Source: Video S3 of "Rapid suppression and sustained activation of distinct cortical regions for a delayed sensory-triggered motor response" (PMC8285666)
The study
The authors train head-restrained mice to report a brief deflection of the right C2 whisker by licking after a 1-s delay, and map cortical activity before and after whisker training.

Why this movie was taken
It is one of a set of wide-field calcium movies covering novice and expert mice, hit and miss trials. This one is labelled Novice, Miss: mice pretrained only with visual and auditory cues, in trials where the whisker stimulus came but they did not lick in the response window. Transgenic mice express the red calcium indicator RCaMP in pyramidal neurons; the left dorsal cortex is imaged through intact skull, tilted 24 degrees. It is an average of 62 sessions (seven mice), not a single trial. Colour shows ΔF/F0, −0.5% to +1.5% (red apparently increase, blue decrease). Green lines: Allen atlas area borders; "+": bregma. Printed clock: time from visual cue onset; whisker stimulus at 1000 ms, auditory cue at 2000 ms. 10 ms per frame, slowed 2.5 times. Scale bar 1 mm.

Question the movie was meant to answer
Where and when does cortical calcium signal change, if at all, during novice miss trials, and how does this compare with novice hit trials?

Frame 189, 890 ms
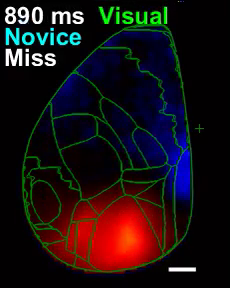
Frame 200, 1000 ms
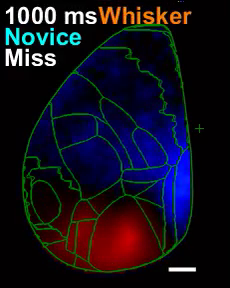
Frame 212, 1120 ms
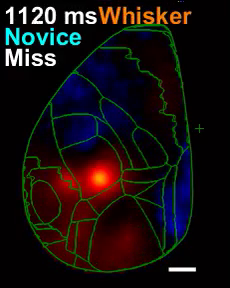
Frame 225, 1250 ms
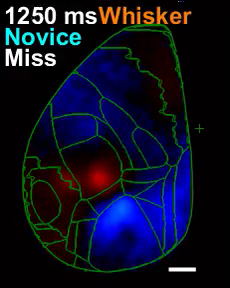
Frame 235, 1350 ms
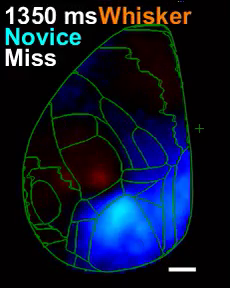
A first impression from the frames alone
The visual trough begins at the edge of visual cortex nearest the barrel field, not at the cue-driven patch. Seen: from about 1140 ms, and clearly at 1170 ms, a negative patch appears in anterior and anterolateral primary visual cortex while its posterior part is still positive. By 1250-1290 ms it forms a horseshoe around the old cue patch. The deepest point is still anterior at 1400 ms and moves to the centre only late in the delay. Inference: residual cue calcium could hide a trough centred on the cue patch, as the notes say. The onset on the side nearest the barrel field about 140 ms after deflection also fits whisker-to-visual suppression. The display alone cannot separate the two.

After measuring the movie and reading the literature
Visual-cortex dip starts anteriorly, without whisker too
After the light cue, the visual-cortex signal falls below baseline first at its front edge, but the paper's own trials without a whisker touch show the same front-first dip, so the touch is not needed to start it.

A flash excites visual cortex, and over the next second the signal falls and goes below baseline. The question was whether the place where it first goes negative, the front of V1 beside the barrel field, means that the whisker deflection at 1000 ms suppresses visual cortex.

The decisive numeric test, a whisker minus no-whisker movie, cannot be run: correct-rejection trials exist only as stills, judged here by eye. With that limit, the whisker reading is not supported.

The front-first order is real. Anterior V1 crosses zero at 1140 ms and posterior V1 at 1230 ms, and all three other movies show the same order. The first blue pixels are close to baseline fluctuation, and the colour map makes the crossing look abrupt. The deepest point does not move to the centre in the delay; it stays anterior until after the tone.

Both correct-rejection averages in the paper, novice and expert, show anterior V1 already blue at 1090 ms around a red posterior patch, and an anterior-deepest trough at 1250 ms, without a whisker stimulus. That is what the first reader named as refutation. Within the movies, the crossing order is predicted by frames before the whisker (Spearman 0.89, 0.95, 0.92, but 0.44 in expert miss), and anterior crossing ranges from 1000 to 1230 ms though the whisker time is fixed. The V1 fall slows after the whisker in four of four movies, while the same measure finds the known tjM1 suppression in expert hits. Vis units show no visible whisker-locked dip, though few were recorded and not specifically at the front.

The simplest account, leftover cue calcium on a uniform dip, did not survive its test. It explains 90% of the V1 pattern at 1000 ms but 10% at 1250 ms, leaving a front-weighted negative residual, in all four movies. That residual is already negative at 1000 ms, shrinks near 1090 and grows after 1140 ms, so a whisker contribution to later depth, about 10%, cannot be excluded. It is not needed, since the anterior focus appears without the whisker and partly survives tdTomato subtraction.

What is shown: order, repetition, and presence without whisker. What is inferred: an aftermath of the visual cue, part haemodynamic as the paper says, part perhaps calcium below baseline. The mechanism is untested. Barrel-to-V1 suppression is established with stronger stimulation (PMC11003985), but not seen here. The brief slowing mostly fits scatter plus a general rise.

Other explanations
1. Whisker-to-V1 suppression STARTS the trough: about 3%. For: the circuit exists (PMC11003985) and anterior V1 adjoins the barrel field. Against: pattern present in 2 of 2 no-whisker averages; V1 fall slows after the whisker in 4 of 4 movies (anterior change of slope +0.11 to +0.20% per 100 ms), while the same measure finds tjM1 suppression in expert hits (-0.135). Vis firing shows no visible whisker-locked dip in novice hit or miss averages, but few Vis probes exist and they are not specifically in anterior V1.
2. Whisker suppression CONTRIBUTES to later anterior depth: about 10%. For: front-weighted residual grows after 1140 ms in 4 of 4 movies, and the anterior minus posterior timing fits. Against: anterior focus also without whisker, and not shallower there by eye.
3. Small positive whisker effect that delays the trough: about 15% as V1 activity. Scatter explains it well: slope change falls with distance from the C2 spot in 3 of 4 movies (0.20 to 0.08 here) and is flat in the fourth; a medial non-visual site shows a similar rise (0.19), which suggests a general component. Decay curvature also contributes.
4. Trough wholly haemodynamic: about 35%.
5. Display or noise alone: rejected; decoded values reach about -0.45% and the order repeats in 4 of 4 movies.

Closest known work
PMC8285666 (source; opened): plots the anterior-first trough with and without whisker and attributes visual negativity about 1 s after the flash to intrinsic signals. What is left is only the unremarked detail that it starts at, and stays deepest in, anterior V1.
PMC11003985 (opened, passages): nearest for the proposed mechanism. Whisker stimulation suppresses visually evoked activity in anterior V1 through barrel-to-V1 feedforward inhibition. Same place and direction; differs in stronger stimulation of many whiskers given together with vision, intrinsic imaging and evoked potentials. It makes the idea plausible in general; this movie does not show it.
PMC4922613 (not opened, abstract): local retinotopic and global haemodynamic components in awake mouse visual cortex.
PMC9905016 (not opened, abstract): sound-evoked V1 activity follows small body movements.

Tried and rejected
Uniform-offset geometry model: fits before the whisker, fails after 1170 ms in 4 of 4 movies; so my first, purely geometric account was narrowed. Against my reading also: crossing order correlates less with the plain 1000 ms level (0.63, 0.88, 0.90, 0.30) than with extrapolation; extrapolated crossing is earlier than seen in all four (median 1106 against 1220 ms here); expert miss fits poorly (0.44); expert miss shows a marginally faster anterior fall at 1140-1240 than before the whisker (-0.037% per 100 ms; the other three +0.045 to +0.099). Novice correct-rejection cortex is more negative overall than miss cortex, so its deeper V1 trough may partly reflect a general offset. Trough minimum travelling to the centre during the delay: not found. Pixel correlations are spatially dependent, no P values; V1 mask hand-drawn.

